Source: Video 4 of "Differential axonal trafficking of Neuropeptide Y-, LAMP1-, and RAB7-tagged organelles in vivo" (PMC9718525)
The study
The authors use live fluorescence imaging of mouse axons, in the living cortex and in acute brain slices, to measure how tagged organelles travel, and test how this relates to synapses and neuronal activity.

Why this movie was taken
It is part of the slice experiments on activity and organelle movement. AAVs injected into the dentate gyrus of wild-type mice express two markers: axon-targeted GCaMP6s (green), a calcium sensor that brightens when calcium rises, and signalling-dead neuropeptide Y fused to mScarlet (magenta), which marks dense core vesicles. Mossy fibre bundles are filmed in CA3, about 500 µm from the injection site, in a 350 µm acute hippocampal slice at 35°C by confocal microscopy. In this experiment axons were recorded before, during and after 1 min of 10 Hz electrical stimulation in the dentate gyrus; the movie does not say when stimulation falls. Single merged panel; the printed clock runs from 0 to 178.74 s, about 0.7 s per frame. Scale bar 10 µm.

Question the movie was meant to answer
How do axonal calcium and the movement of NPY-tagged organelles behave over the recording, and are they related?

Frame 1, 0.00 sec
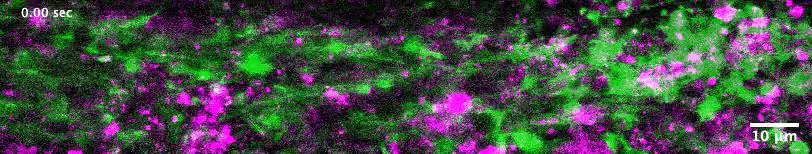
Mossy fibres, the thin unmyelinated axons of dentate granule cells, run here as a bundle through CA3, where their giant boutons contact pyramidal cells. Dense core vesicles filled with neuropeptides are made in the granule cell body and carried along axonal microtubules, outward by kinesins and back by dynein, and many pause or are stored at boutons. Spikes open voltage-gated calcium channels, strongest at boutons, and the calcium that enters triggers release. In other neurons it has also been reported to alter vesicle transport or capture, so the experiment asks whether a minute of 10 Hz firing does so here.

At the start, GCaMP6s outlines streaks along the bundle and several swollen patches, probably boutons. One frame cannot separate resting calcium from ongoing activity, because brightness also depends on expression and on how many axons overlap. NPY-mScarlet sits in small spots, probably single vesicles or small groups, and in larger clumps several micrometres across, probably boutons' vesicle stores, though cell bodies or accumulations of the marker are possible. Some NPY spots overlap GCaMP and others do not, as expected if the two viruses label only partly shared sets of axons. Which vesicles are travelling can be judged only from later frames.

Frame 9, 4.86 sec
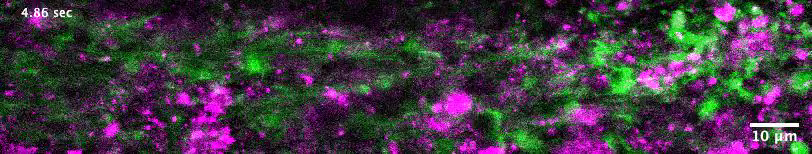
GCaMP6s fades across the bundle from the first moment, either because calcium is falling from an earlier high or because the indicator loses brightness as the laser comes on. The signal drops by about a quarter in nearly 5 s, by a similar fraction in the thin axons, the diffuse signal and the dimmer boutons. In axons generally, calcium pumps and sodium-calcium exchange remove calcium within a fraction of a second to seconds, and GCaMP6s releases it slowly, so the pace could fit recovery from firing. A burst confined to some axons would leave a patchier loss, however, so the even fall is at least as easily explained by bleaching or a reversible dark state of the indicator. The brightest presumed boutons do not fade, which simple bleaching does not explain; GCaMP6s saturated by high calcium might, so the cause stays open.

The NPY clumps and several isolated spots between the axons hold their positions, which suggests dense core vesicles that are stored or paused, probably at boutons. One bright NPY spot beside the bright boutons behaves differently: it shifts by about 2 µm along the bundle, as a vesicle, or a few together, starting to travel would. One mover is too little to link transport to calcium.

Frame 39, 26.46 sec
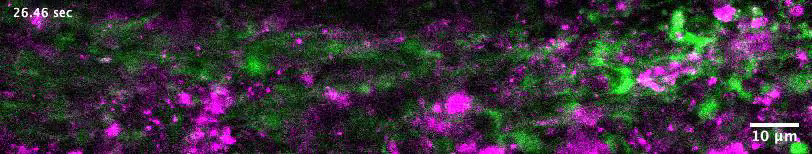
Dense core vesicle transport is visible while the mossy fibres are mostly quiet. One bright NPY spot leaves the region beside the bright boutons and travels about 15 µm along the bundle, away from them, at about 0.7 µm/s on average with a stop of a few seconds near 16–20 s. The speed, the straight path and the pause fit a vesicle, or a few together, carried by motors on microtubules; the movie does not show which end is the cell body, so kinesin and dynein cannot be told apart. The large NPY clumps and many small spots keep their places for over 20 s, so most visible vesicles are stored or paused.

GCaMP6s fades further until about 12 s, to roughly two thirds of its starting brightness in most of the bundle, then stays nearly flat while the same presumed boutons remain brightest. Sustained 10 Hz firing would usually build up a clear, lasting rise, so the train is not under way. The bundle is not entirely silent: one small bouton at its margin brightens briefly near 11 s and doubles its signal at 24 s for one or two seconds, as expected of one or a few spontaneous spikes. Long-range transport therefore proceeds without a shared calcium rise.

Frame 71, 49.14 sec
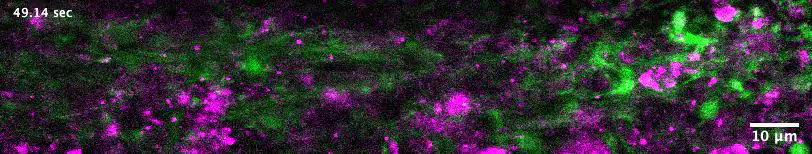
Mossy fibres remain in a low-calcium state for another 23 s, and vesicle transport continues in it. GCaMP6s stays close to its settled level in both the thin axons and the presumed boutons, with only a slow downward drift and no shared rise, so the 10 Hz train has probably not begun. The plateau now spans more than 35 s, so the brightest boutons more likely reflect high expression, larger volume or lastingly raised calcium than continuing spiking.

The travelling NPY spot covers about another 6 µm and reaches the edge of the large mid-bundle clump by about 36 s, where it becomes faint; a dimmer spot then creeps on in the same direction at about 0.3 µm/s, perhaps the same vesicle on a slower run. A second vesicle sets off at about 38 s in the lower part of the bundle and moves about 9 µm the same way by 49 s. Most stores are largely stable: the large NPY clumps keep their places, while one compact spot beside a bouton becomes elongated between about 34 and 42 s, probably as vesicles shift within a small group or focus changes slightly. The clumps also dim steadily, through bleaching, slow focal drift or vesicle loss. Neither local rearrangement nor long runs need a visible calcium rise.

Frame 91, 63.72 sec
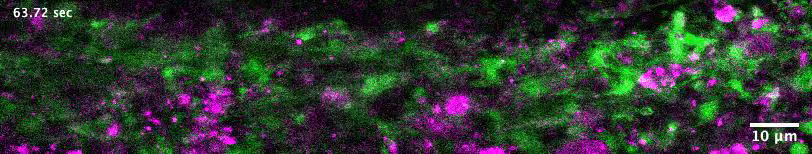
Calcium now rises across much of the mossy fibre bundle, probably because the 10 Hz train has begun. GCaMP6s is still at its settled level at 59.94 s, then brightens within about a second and climbs until about 64 s, by just over a quarter averaged over the bundle but two- to sevenfold at many separate boutons. Several swollen patches several micrometres wide emerge from near-darkness, as expected if spikes open calcium channels in giant boutons whose resting signal was too dim to see. The continuing climb fits calcium entering faster than it is cleared, plus GCaMP6s's slow response. The presumed boutons that were already bright barely change. One small bouton that gave a brief, isolated calcium transient at 52 s is among the strongest responders.

Transport does not stop at the onset. The second travelling vesicle finishes its run by about 55 s, having covered about 15 µm at 0.9 µm/s. A fainter one, starting near 54 s, moves in the same direction at about 0.7 µm/s and crosses the moment of the calcium rise without a visible halt; whether its own axon fired is unknown. The NPY clumps and nearby small spots hold their places, which argues against a sudden focus shift. One NPY spot now lies on the edge of a newly visible bouton, but was already there, so it was not recruited by calcium.

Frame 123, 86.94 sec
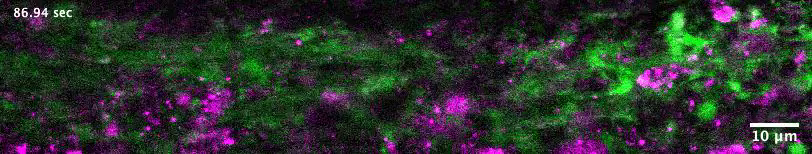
Calcium in the mossy fibres peaks early and then partly subsides, although the 1 min train is probably still running. Averaged over the bundle, GCaMP6s loses about half of its rise by 87 s, but boutons differ. At least three that flared strongly sag slowly for 10–15 s and then drop to their resting level within about 5 s, between roughly 76 and 84 s, while others stay clearly raised. The slow sag suggests weakening calcium entry, through channel inactivation or missed spikes. The later quick drop is nearer the speed at which calcium and GCaMP6s switch off, so those axons have probably stopped following the stimulus altogether. Uniform bleaching cannot explain such selective loss.

Dense core vesicles keep travelling during the raised calcium. At about 82–88 s one NPY spot crosses about 10 µm in the lower bundle at 1.8 µm/s, and another covers about 7 µm in about 3 s nearer the end away from the bright boutons. Both head toward the bright boutons, opposite to the runs before the rise, and are faster; with so few vesicles this may be chance. The NPY spot on a fading bouton's edge, a second spot nearby and the large clumps stay essentially in place. Stored vesicles are therefore not obviously mobilised within about 25 s, and raised calcium does not abolish transport.

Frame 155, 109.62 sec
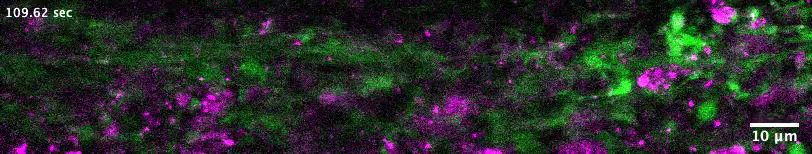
Mossy fibre calcium declines only slowly here, with no second shared rise and no abrupt drop to mark the end of stimulation. GCaMP6s dims slightly along the thin axons, and one moderately bright presumed bouton keeps its shape but is a little weaker by 109.62 s. If the train began near 60 s, it should still be running, so calcium entry may be low but continuing, with fewer axons following each pulse. One presumed bouton holds nearly its full response while others have returned to rest, so slow clearance or bleaching alone fits poorly. A thin process leaving one of the brightest boutons becomes clearer by about 106 s, perhaps from local calcium or slow focal drift.

Most dense core vesicle stores remain in place: the NPY clumps persist though dimmer, and a spot beside the dimming bouton stays put throughout. A faint NPY spot in the half of the bundle away from the bright boutons moves about 5 µm toward them from about 97 s, at just under 1 µm/s, then pauses at about 106 s for several seconds. Nearly 50 s after the calcium rise, stored vesicles show no obvious mass release or mobilisation, and transport with pauses continues.

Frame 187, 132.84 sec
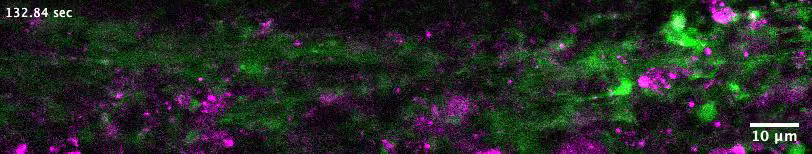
Calcium falls back in the mossy fibres, probably because the 10 Hz train has just ended. GCaMP6s stays elevated at many boutons through 119 s, most clearly in one in the middle of the bundle and one among the bright boutons. From 120 s they drop together, and those two are nearly lost in the background by 124.74–129.06 s. The shared drop comes 60 s after the rise, matching a 1 min train, and supports my earlier guess that calcium entry was low but continuing. With spiking over, pumps and exchangers would clear calcium while GCaMP6s releases it over seconds. Neighbouring boutons that were bright before the rise remain bright, so neither bleaching nor a focus shift explains this selective loss well.

Transport again continues across the calcium step. One NPY spot at the end of the bundle farthest from the bright boutons sets off at about 116 s and moves about 8 µm away from them at 0.5 µm/s, without halting as calcium drops at 120 s. Two fainter spots make short runs of 2–4 µm the other way between about 119 and 125 s. The NPY clumps and most nearby spots stay in place, so stored vesicles show no matching rearrangement. One spot beside the fading bouton weakens by 132.84 s, continuing a long gradual loss that bleaching, focal drift or vesicle loss could explain.

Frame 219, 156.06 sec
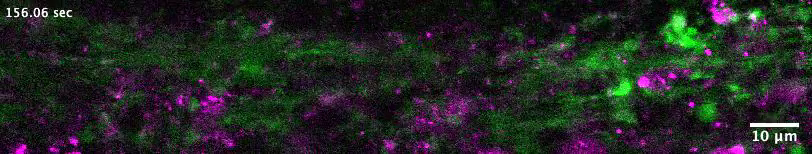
Mossy fibres stay in a quiet, low-calcium state after the presumed end of the train. GCaMP6s remains close to its post-train level in the thin axons, and the two boutons that lost their signal near 120 s do not light up again. The bundle therefore shows no shared after-discharge, although single spikes could be lost in the noise. The boutons that were bright before the rise remain bright, again pointing to high expression, volume or lastingly raised calcium rather than continuing spiking.

Dense core vesicles are mostly still. The NPY spot that ran through the end of the train stops at about 133 s, then creeps only about 2 µm farther, and no other long run is clear. Transport is thus less conspicuous than before, but vesicles have dimmed, so faint ones may be missed, and the pause comes more than 10 s after calcium fell. The large NPY clumps and many isolated spots persist in place, including a compact spot among the thin axons beyond the bright boutons. Some NPY signal weakens, notably within the clump next to a bright bouton, without a visible path of departure; bleaching or slow focal drift could explain this as well as vesicle loss. There is no obvious delayed mobilisation of stored vesicles.

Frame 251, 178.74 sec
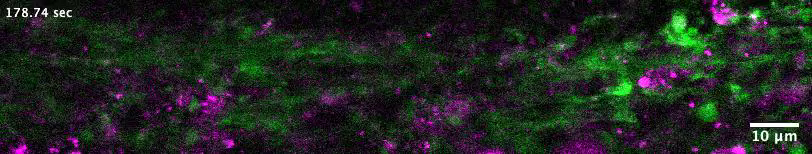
Mossy fibres remain at rest to the end of the recording, almost 60 s after the presumed end of the train. GCaMP6s shows no new shared rise in the thin axons, the boutons that lost calcium signal near 120 s stay dark, and the boutons bright from the start stay bright. The recording therefore contains one clear shared calcium rise, from about 60 to 120 s, with no lasting rise afterwards.

Dense core vesicle stores also keep their places: the NPY clumps and compact spots beside the bright boutons persist, with only flicker and slight dimming that bleaching could explain. Transport has not ceased, since at about 168–174 s a faint NPY spot at the edge of the field beyond the bright boutons moves about 5 µm toward them at roughly 1 µm/s. Stored vesicles thus show no obvious bulk mobilisation during or after the calcium rise. Whether activity changes the number, speed or capture of the moving vesicles cannot be decided from the handful seen here; it needs tracking across many slices and unstimulated controls.

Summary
Mossy fibres carry spikes from dentate granule cells to boutons in CA3, where calcium entry drives release. Microtubule motors bring dense core vesicles from the cell body, and many pause or are stored at boutons. GCaMP6s fell by more than a third within about 12 s of the start and stayed low until 60 s, apart from brief spontaneous transients in one small bouton. Calcium then rose at many boutons within about a second, peaked near 64 s, partly subsided, and dropped together at 120 s. This 60 s episode probably marks the 10 Hz train. No shared rise followed, up to 178.74 s. Most NPY clumps and spots kept their places, but single vesicles travelled 5–20 µm along the bundle, some with pauses, before, during and after the rise. NPY signal fell steadily to about half, unevenly and with no step at either calcium transition; bleaching and slow focal drift probably contribute most.

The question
Partly. Calcium behaviour is clear: low before about 60 s, raised until 120 s, then low; the stimulation timing is inferred from this pattern. Calcium causes no obvious bulk mobilisation of stored vesicles. Transport does not require a shared calcium rise, since two vesicles ran about 15–20 µm at 0.6–0.9 µm/s in the quiet period. Nor does the rise abolish it: one vesicle kept moving across the onset, others ran at up to about 2 µm/s near 82–88 s, and another crossed the end of the train. About ten clear runs are too few to tell whether activity changes vesicle number, speed, direction or capture, and it is unknown whether each carrying axon fired. Tracking across many slices, with unstimulated controls, is needed.

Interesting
1. GCaMP6s fades at the start by a similar fraction almost everywhere except the brightest boutons, in a pattern unlike the punctate response to the presumed train. The drop is certain; bleaching or a reversible dark state of the indicator now seems likelier than recovery from a burst, but the unfading bright boutons leave doubt. Pre-illumination, tetrodotoxin and a calcium-insensitive GFP would separate these.

2. The clear runs starting before the rise headed away from the bright boutons, whereas those starting at 80–100 s headed toward them and the two near 82–88 s were faster. This could reflect activity acting on motors, but with a few vesicles in different axons chance is at least as likely; my confidence is low. Direction and speed scored in many stimulated and unstimulated slices, with the cell-body end known, would test it.

3. Boutons respond unequally: about a quarter of the responding boutons were back at rest well before 120 s, several of them dropping quickly at about 76–84 s, while one held nearly its full response until the end. I am confident that the responses differ, and moderately so that some axons stop following the stimulus. Sparse labelling with voltage imaging or fibre-volley recording would distinguish this from weakening calcium entry.

